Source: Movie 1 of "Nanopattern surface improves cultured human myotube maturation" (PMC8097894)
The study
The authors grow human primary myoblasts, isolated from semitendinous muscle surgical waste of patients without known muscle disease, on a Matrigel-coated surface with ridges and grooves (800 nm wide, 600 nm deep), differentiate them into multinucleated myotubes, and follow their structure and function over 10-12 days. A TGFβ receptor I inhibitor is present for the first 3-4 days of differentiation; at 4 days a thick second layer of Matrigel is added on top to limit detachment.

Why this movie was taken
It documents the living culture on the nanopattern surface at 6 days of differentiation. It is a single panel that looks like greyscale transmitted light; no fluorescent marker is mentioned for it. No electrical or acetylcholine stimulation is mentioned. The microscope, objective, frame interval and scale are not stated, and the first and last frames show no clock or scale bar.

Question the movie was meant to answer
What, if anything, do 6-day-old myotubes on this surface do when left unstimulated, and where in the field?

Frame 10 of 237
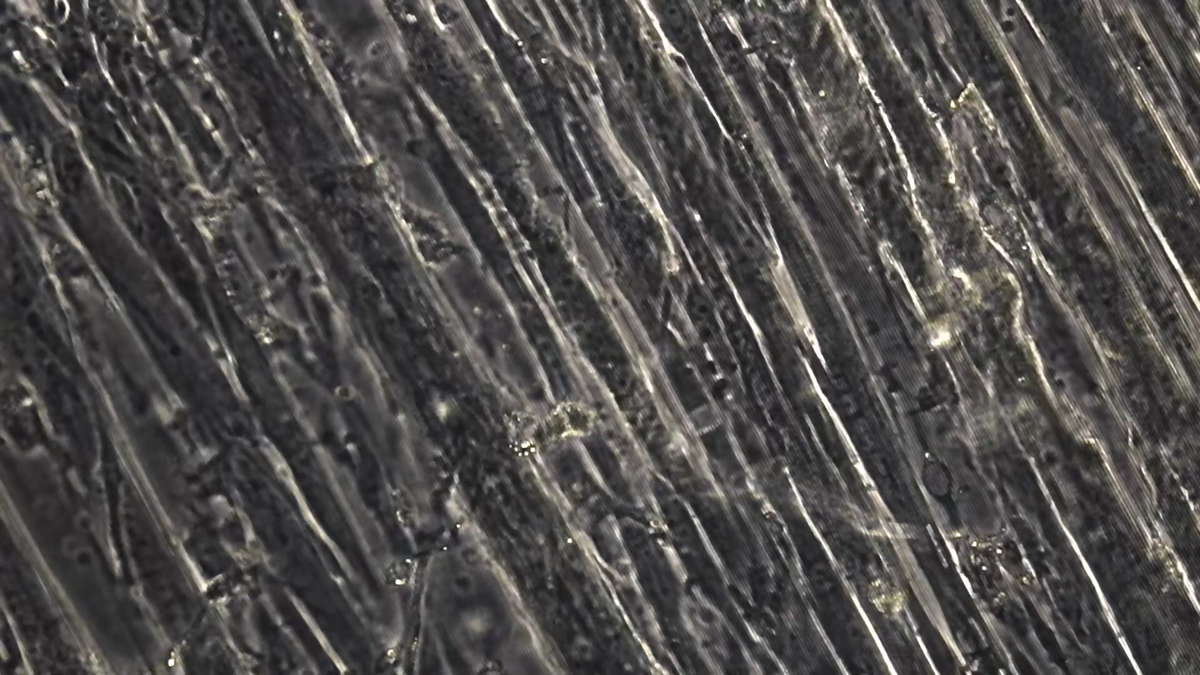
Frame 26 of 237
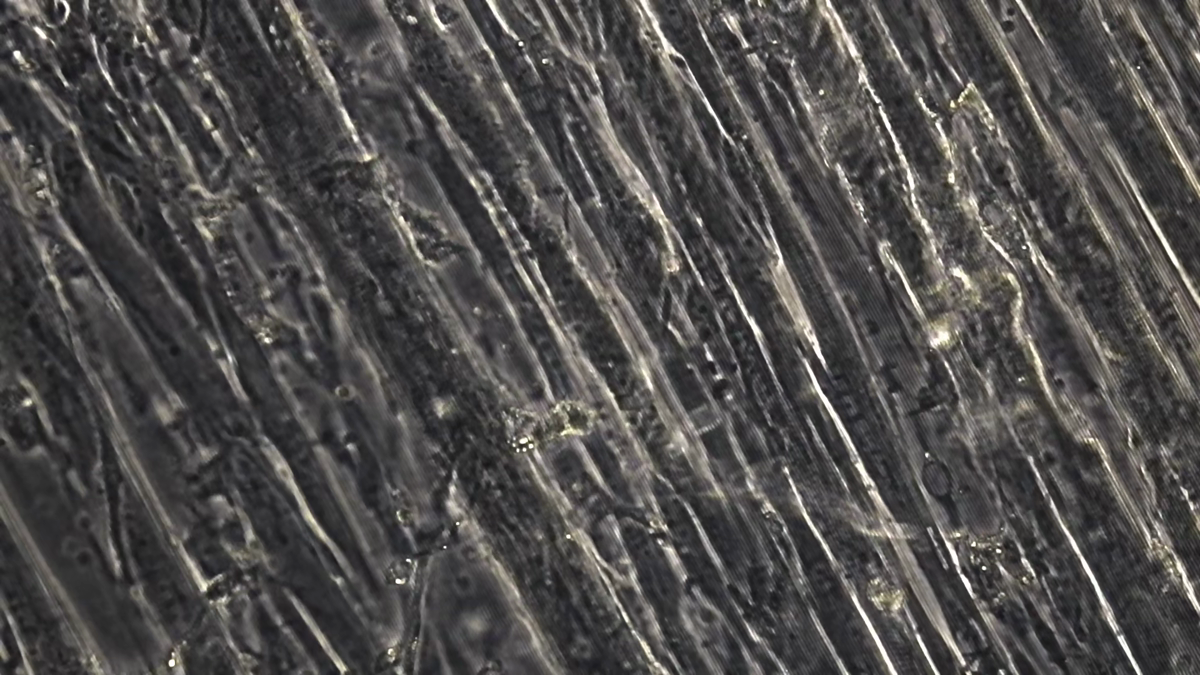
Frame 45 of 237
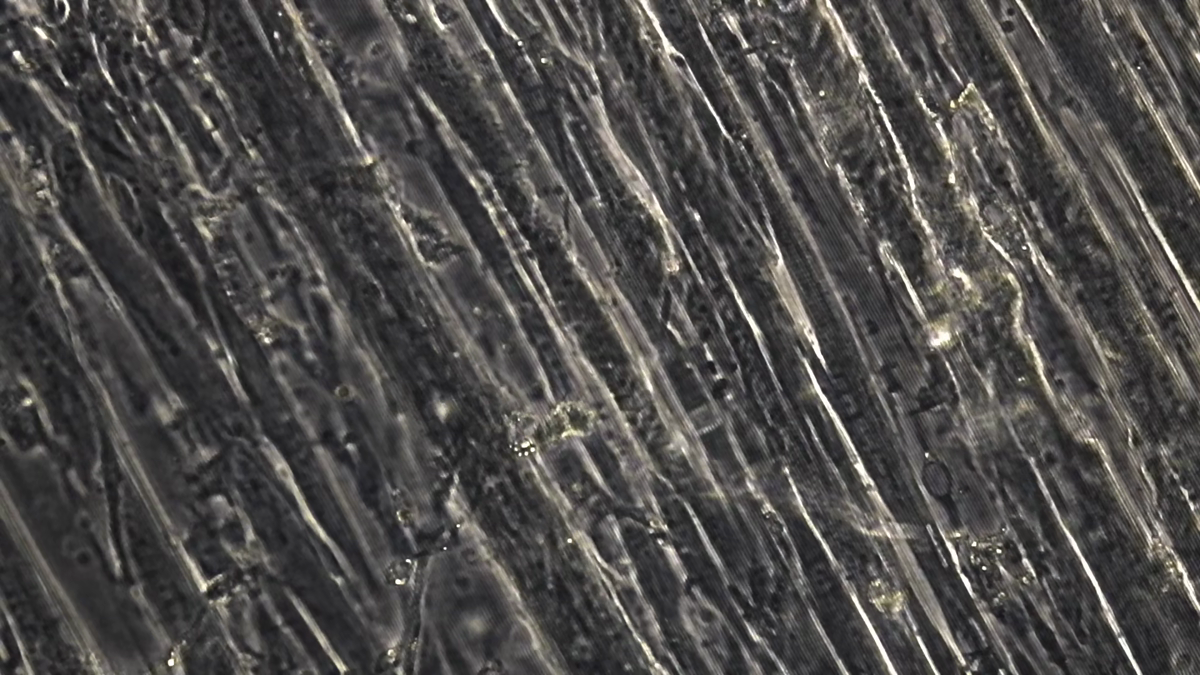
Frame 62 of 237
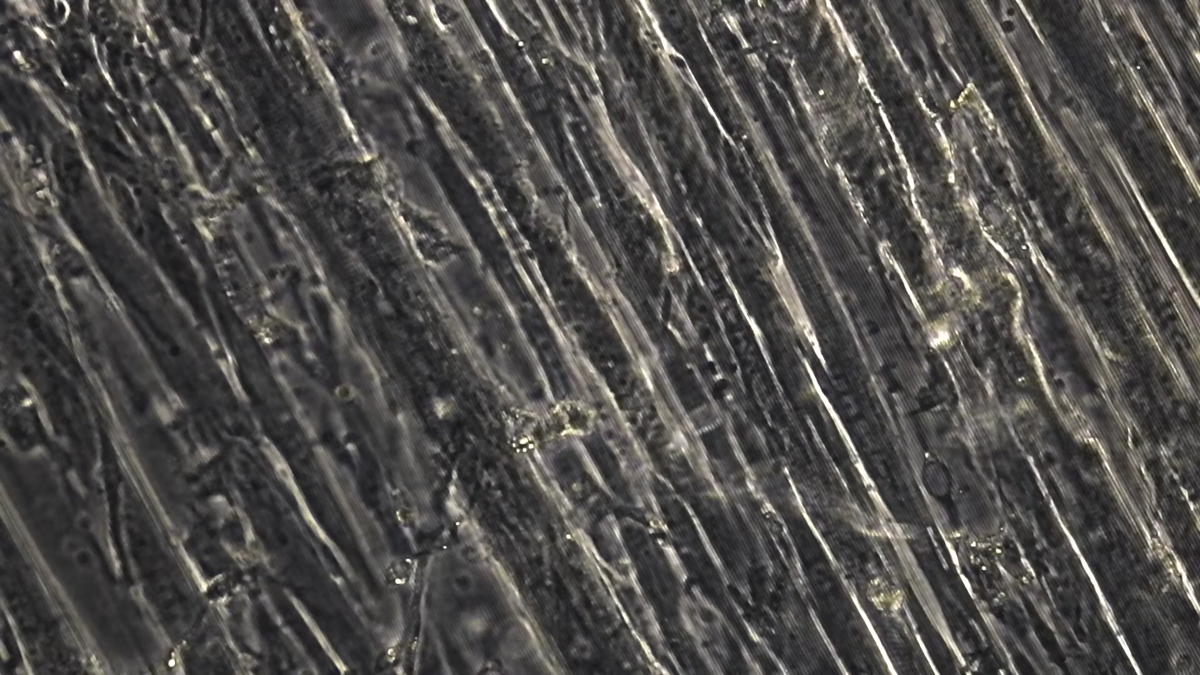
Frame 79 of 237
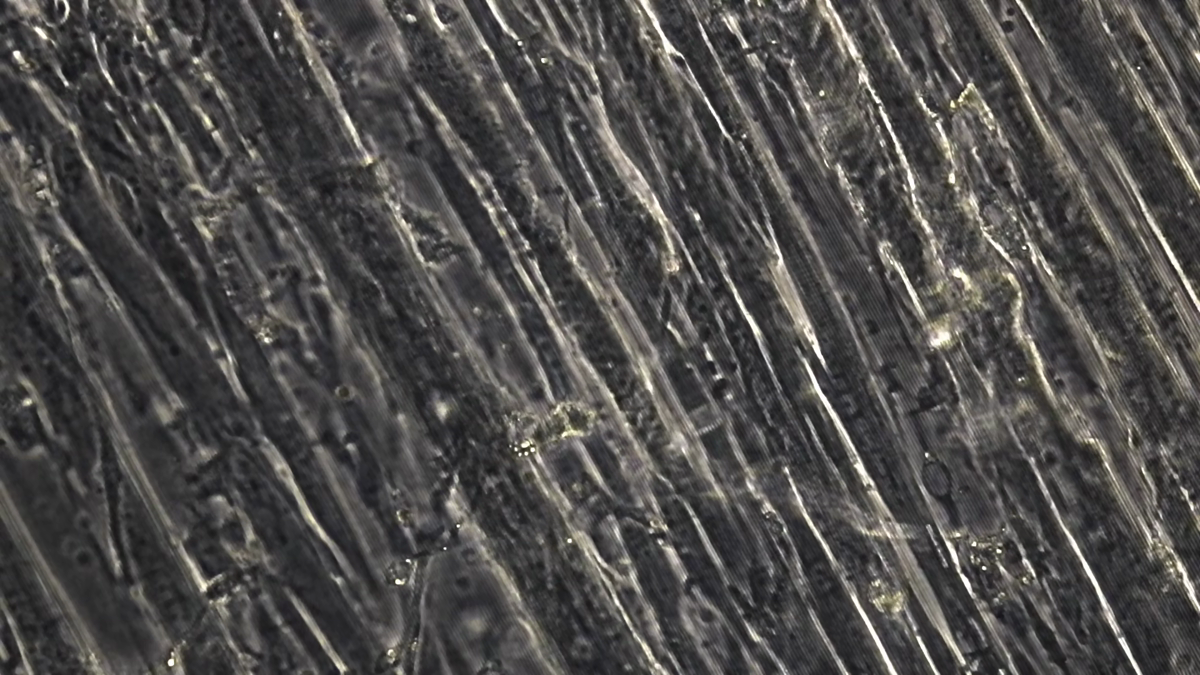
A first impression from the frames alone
Separate myotubes contract as one unit without a nerve or a stated stimulus. Frames show seven contractions in which many tubes leave rest within about one frame of each other and then all rest together. Mature fibres are electrically isolated (established knowledge), so field-wide synchrony is unexpected. Inference: the tubes are electrically coupled, or are branches of one partly fused syncytium, possibly favoured by the TGFβ receptor inhibitor. Synchronous firing attributed to incomplete fusion is reported in rat myotubes (PMC5095645), and TGFβ inhibition promotes fusion and branching (PMC7854756). Mechanical triggering through the shared matrix and an undeclared stimulus remain possible.

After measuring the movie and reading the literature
Cultured human muscle cells twitch in step
In one film of six-day-old human muscle cells grown without nerves, 18 confirmed moving regions start all seven twitches at nearly the same film frame but relax differently, and the film cannot show whether they are separate cells, one joined cell, or a few active cells pulling others.

What cannot be tested comes first. There is one film, no second movie, and no calcium, voltage, dye-transfer or coupling-block data. The cause of the synchrony is therefore inferred, and the film does not show that the moving bands are separate cells.

What is seen is solid. All 7 of 7 contractions engage the same pattern, starting near frames 8, 43, 77, 112, 148, 185 and 224. Motion exceeds 1 px in about a third of the field, against 0.02% between rest periods. Of 19 segmented regions, 18 were confirmed by a second method and one was not. In 132 of 133 region-beats the start lay within one frame of the field median. Regions were chosen because they moved on the beat, so an independent tube could have been missed.

Several measurements speak against strict unity. Tile onsets span about 1.25 frames, more than their beat-to-beat scatter, and the regions moving up-left start about 0.4 frame later than those moving down-right. Half-rise times differ by up to 1.65 frames. Relaxation differs clearly: 5 of 19 regions have short twitches and 14 of 19 long ones, and four swing past rest. 'Common onset' holds; 'one unit' does not.

Opposite movement in 12 and 6 confirmed regions, with still gaps between, argues against a single tube dragging the field. A few active tubes remain possible, because two time courses describe nearly all waveforms.

Pacing is unlikely but not excluded. Intervals lengthen to 39 frames while twitch width holds within 1%, and the paper calls the contractions spontaneous. Yet the paper's own 10 s protocol would give 33 frames at its calcium frame rate, close to the rhythm seen.

I favour shared electrical excitation through coupled tubes or branches of one syncytium, at about 55%. A role of the TGF-beta inhibitor is conjecture: it enhances fusion, but no culture without it was filmed.

The source paper reports spontaneous contraction in 30-40% of day-6 cultures; I found no statement on synchrony in searched text, and none of its six figures plots spontaneous activity. Supplementary Figures 2-3 were read as text only. The phenomenon is known: rat myotubes fire together from day 3-4, attributed to incomplete fusion or coupling, and mouse cultures synchronise later. What remains new is the setting alone: human primary myotubes, day 6, nanogrooves, one film.

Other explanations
1. A few active tubes drag the rest through the matrix, about 20%. For: only two main time courses; later onset in the up-left group. Against: sharp bands, opposite directions, still gaps. Some weak regions may well be passive. Untested: strain map was too noisy to show local shortening.
2. Mechanical triggering of excitable neighbours, about 10%. For: common Matrigel layer; small repeatable lags. Against: must act within about a frame in 7 of 7 beats; not excluded because the frame interval is unknown.
3. Undeclared or shared external stimulus, about 8%. For: nearly regular; the paper's protocol is a burst every 10 s, which at its 3.3 Hz calcium frame rate is 33 frames, close to the 34-39 seen. Against: intervals lengthen with constant twitch width; a colour transmitted-light video, not the fluorescence recording; the paper calls it spontaneous. No stimulator record is available.
4. Common chemical cue or other, about 6%. Autocrine receptor agonist is mentioned in PMC6190753; slow diffusion fits poorly with near-common onset.
5. Camera or compression artefact creating the synchrony, about 1%. Apparent keyframes every 15 frames coincide with three onsets, but region lags agree with the other four beats (r=0.86).
The top-to-bottom lag (bottom earlier by 0.6-0.9 frame per image height) may be rolling shutter, waveform shape or a real wave; not read as propagation.

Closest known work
Nearest: PMC5095645 (passages opened): rat myotubes fire concomitant spontaneous bursts from day 3-4, attributed to unfinished fusion or electrical coupling. Same kind of event and similar age; differs in species, surface and method.
PMC6190753 (passages opened): mouse primary myotubes become synchronised over the chip after about 20 days (all N = 9 cultures); it cites 1981 work in which most myotubes contract in unison at about 14 days.
PMC7854756 (passages opened): TGF-beta inhibition, including SB431542, increases fusion; abstract reports branching in mouse and human; no synchrony in the passages.
PMC7712960 (passages opened): human iPSC myotubes contract spontaneously, and synchronously upon electrical stimulation.
PMC4672046 (passages opened): spontaneously contracting human stem-cell myotubes; no synchrony in the passages.
PMC6845233, PMC9189389, PMC5760720: search openings only.
What is left as new: only the setting, human primary myotubes at day 6 on nanogrooves, in one film.

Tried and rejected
Rejected: stage shift or focus jump (median shift about 0.1 px and opposite directions); noise (rest-versus-rest null); compression keyframes as cause. Disfavoured: fixed-rate pacing or drifting frame clock. Failed or weak tests: axial strain map too noisy; off-beat search covered few frames; Fourier sarcomere spacing gave no reliable peak; first patch-correlation run crashed and was replaced. Not claimed: an onset wave from bottom to top, since rolling shutter gives the same sign.
Missing and impossible with this material: calcium or voltage imaging, dye transfer, gap-junction block, cutting, no-inhibitor culture, stimulator record, a second film.

